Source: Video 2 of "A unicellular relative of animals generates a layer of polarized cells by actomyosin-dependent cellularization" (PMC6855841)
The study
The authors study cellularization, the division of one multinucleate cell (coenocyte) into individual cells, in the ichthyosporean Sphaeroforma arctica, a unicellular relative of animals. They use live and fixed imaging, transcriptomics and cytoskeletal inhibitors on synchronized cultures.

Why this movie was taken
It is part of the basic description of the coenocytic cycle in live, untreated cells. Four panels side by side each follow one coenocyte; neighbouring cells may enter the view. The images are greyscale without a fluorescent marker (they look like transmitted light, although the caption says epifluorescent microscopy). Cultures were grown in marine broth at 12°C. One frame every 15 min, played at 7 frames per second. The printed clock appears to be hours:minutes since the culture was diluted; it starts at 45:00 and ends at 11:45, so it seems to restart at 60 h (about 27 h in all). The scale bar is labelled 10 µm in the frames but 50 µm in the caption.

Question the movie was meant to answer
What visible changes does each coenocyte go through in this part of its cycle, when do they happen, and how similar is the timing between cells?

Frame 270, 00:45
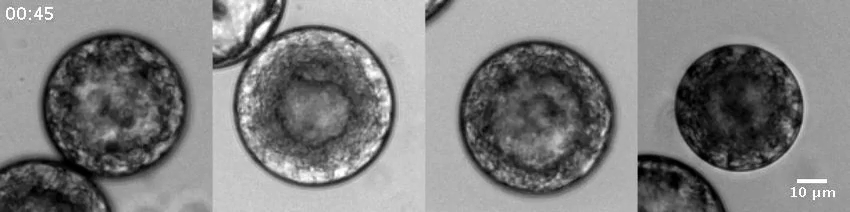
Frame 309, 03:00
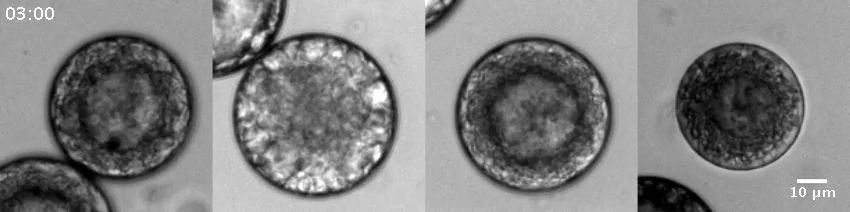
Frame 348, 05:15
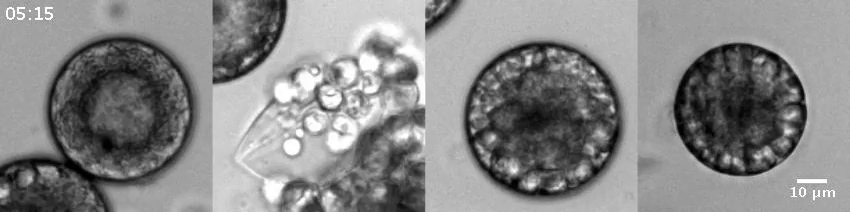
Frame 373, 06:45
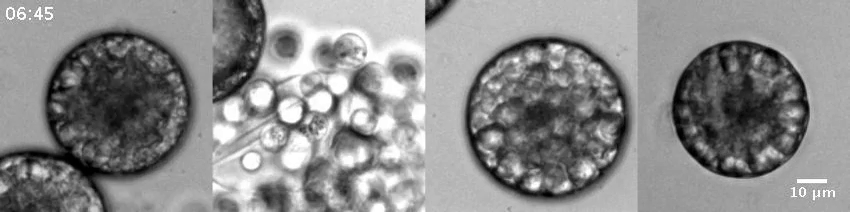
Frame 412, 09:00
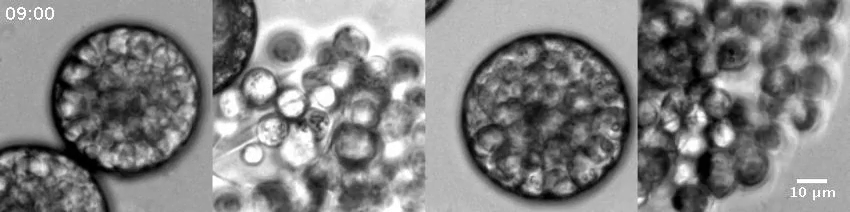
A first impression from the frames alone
Flip has a lopsided intermediate, and a sizeable cavity vanishes with almost no change in outer size. Seen: at 04:00 the third cell's cavity is angular and distorted while fine radial lines cross the layer. The first cell shows a smaller, dark-edged remnant at 06:00. In both, the cavity is gone one frame later. The cavity spans roughly half the cell's diameter, so about an eighth of its volume if spherical, yet the wall narrows only 1-2%. Inference: cavity contents must mostly spread between or into the new cells, not leave. The distortion suggests collapse starts in one region, as a local tear or release of tension spreading through the layer would do.

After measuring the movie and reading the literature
Central space closes with almost no overall shrinkage
Just before its new cells separate, this single-celled relative of animals closes a central space of roughly 4-12% of its volume within about 15-30 minutes; four of four cells narrowed by only 0.9-1.6%, and a lopsided stage was seen by eye in one of them but not in a cell filmed at 5-minute steps.

Before its daughters separate, a Sphaeroforma coenocyte is a shell of inward-growing cells around a central space. The first reader saw this space distort and vanish while the outer wall barely moved, and suggested local collapse with the contents retained.

What could not be tested comes first. No movie has a fluid tracer, none is faster than 5 min, and I ran no neighbour-wall control for the small size change. My shape measurement also failed to separate the distorted frame from earlier ones.

In Video 2 all four cells lose the central disc within one or two 15-min steps. Before that it is 0.33-0.49 of the cell's diameter, 4-12% of the volume if spherical. Outer diameter falls 0.9-1.6% in four of four and recovers within 0.25-1.25 h of its minimum. That fall is 3-5% of volume, a large part of the cavity, so Video 2 does not show that the contents stay. A D-shaped disc is seen by eye in one cell of four, in one time point; panel 1's remnant is fairly round.

Video 4, one cell with membrane dye at 5-min steps, is the better test. Its disc closes from 0.36-0.39 of the radius at 05:10-05:20 to nothing at 05:30, concentrically, as furrows reach inward. The dye-edge diameter stays at 219.9-220.1 px meanwhile, but it had narrowed by 1.6% in the 55 min before, about 5% of volume, so slow earlier fluid loss remains open. Video 3 shows furrows all round, but could not be measured. Video 1 shows disc loss in three of five cells, with one perhaps oval disc, unmeasured.

Rapid closure at almost fixed size is therefore supported; complete retention is not shown; a general lopsided stage is not supported. Uneven ingrowth in some cells is possible, since the fixed cell in source Fig 2B V has an off-centre remnant. A tear is not needed and is untested.

The source already says that polarized cells grow to fill the cavity before flip, and plots a nearly flat diameter, though its furrow plot stops near 6 um. PMC13710129 describes furrows converging at the centre and, after centrifugation, unequal furrows. What is left as new is small: the volume budget, the reversible dip, and occasional unevenness. Fig 6 and its supplement were not opened, as the call budget was spent.

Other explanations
1. Local tear or tension release spreading from one site, 10%. For: 1 of 4 Video 2 cells by eye; one fixed cell, Fig 2B V, with an off-centre remnant and one-sided actin arc. Against: Video 4 closes concentrically; Video 3 furrows are all round; panel 1's remnant is nearly round; my shape measure. A start lasting under 5 min is untested.

2. Uneven ingrowth without a tear, 25%. Same evidence for; Video 4 against. Not separable from rival 1 here, but needs less.

3. Loss of focus or contrast rather than closure, 10%. For: single planes; the rim changes look at flip. Against: dye and bright field in Video 4 agree. Not excluded in Video 2.

4. Much of the cavity fluid is expelled, before or during closure, 30%. For: 3-5% volume dip in 4 of 4 Video 2 cells and the earlier 1.6% narrowing in Video 4. Against: no fall during closure in Video 4. Untested with a tracer.

5. Spliced or blended frames, under 3%: time points are separately held.

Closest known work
PMC6855841 (source; opened in part): the same event, inward growth filling the cavity, a flat diameter plot, and one lopsided late figure panel. Left over: volume budget, the small dip, and whether closure is sometimes uneven.

PMC13710129 (Life Sci Alliance 2026; passages opened): same species; furrows 'converge at the center', then an abrupt Flip; 40 min from first invagination to Flip in controls; compartments longer on the nuclear-rich side after centrifugation, so induced uneven ingrowth is known. Differs: asymmetry imposed, not spontaneous; no cavity budget in the passages returned.

PMC6013282: seen in search results only, not opened.

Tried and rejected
First outer-edge fit (steepest gradient) failed on panels 1 and 3; replaced by a half-depth edge in neighbour-free sectors. Outer fits in Video 3 failed (mostly under 50% inliers). The bright-field fit in Video 4 agrees on the earlier narrowing (about 228.8 to 225.4 px, 04:20-05:10, with two outlier time points) but jumps to an inner edge from 05:25, so it cannot confirm constancy during closure. The cavity tracer was discarded after flip, where it gives 0.62-0.81, and it does not separate the D shape. After 05:30 the Video 4 disc fit is noise with zero contrast. Video 1 at 20 min gave no clear lopsided case; some crops ended before flip. Videos 6 and 8 were viewed in a few frames only.

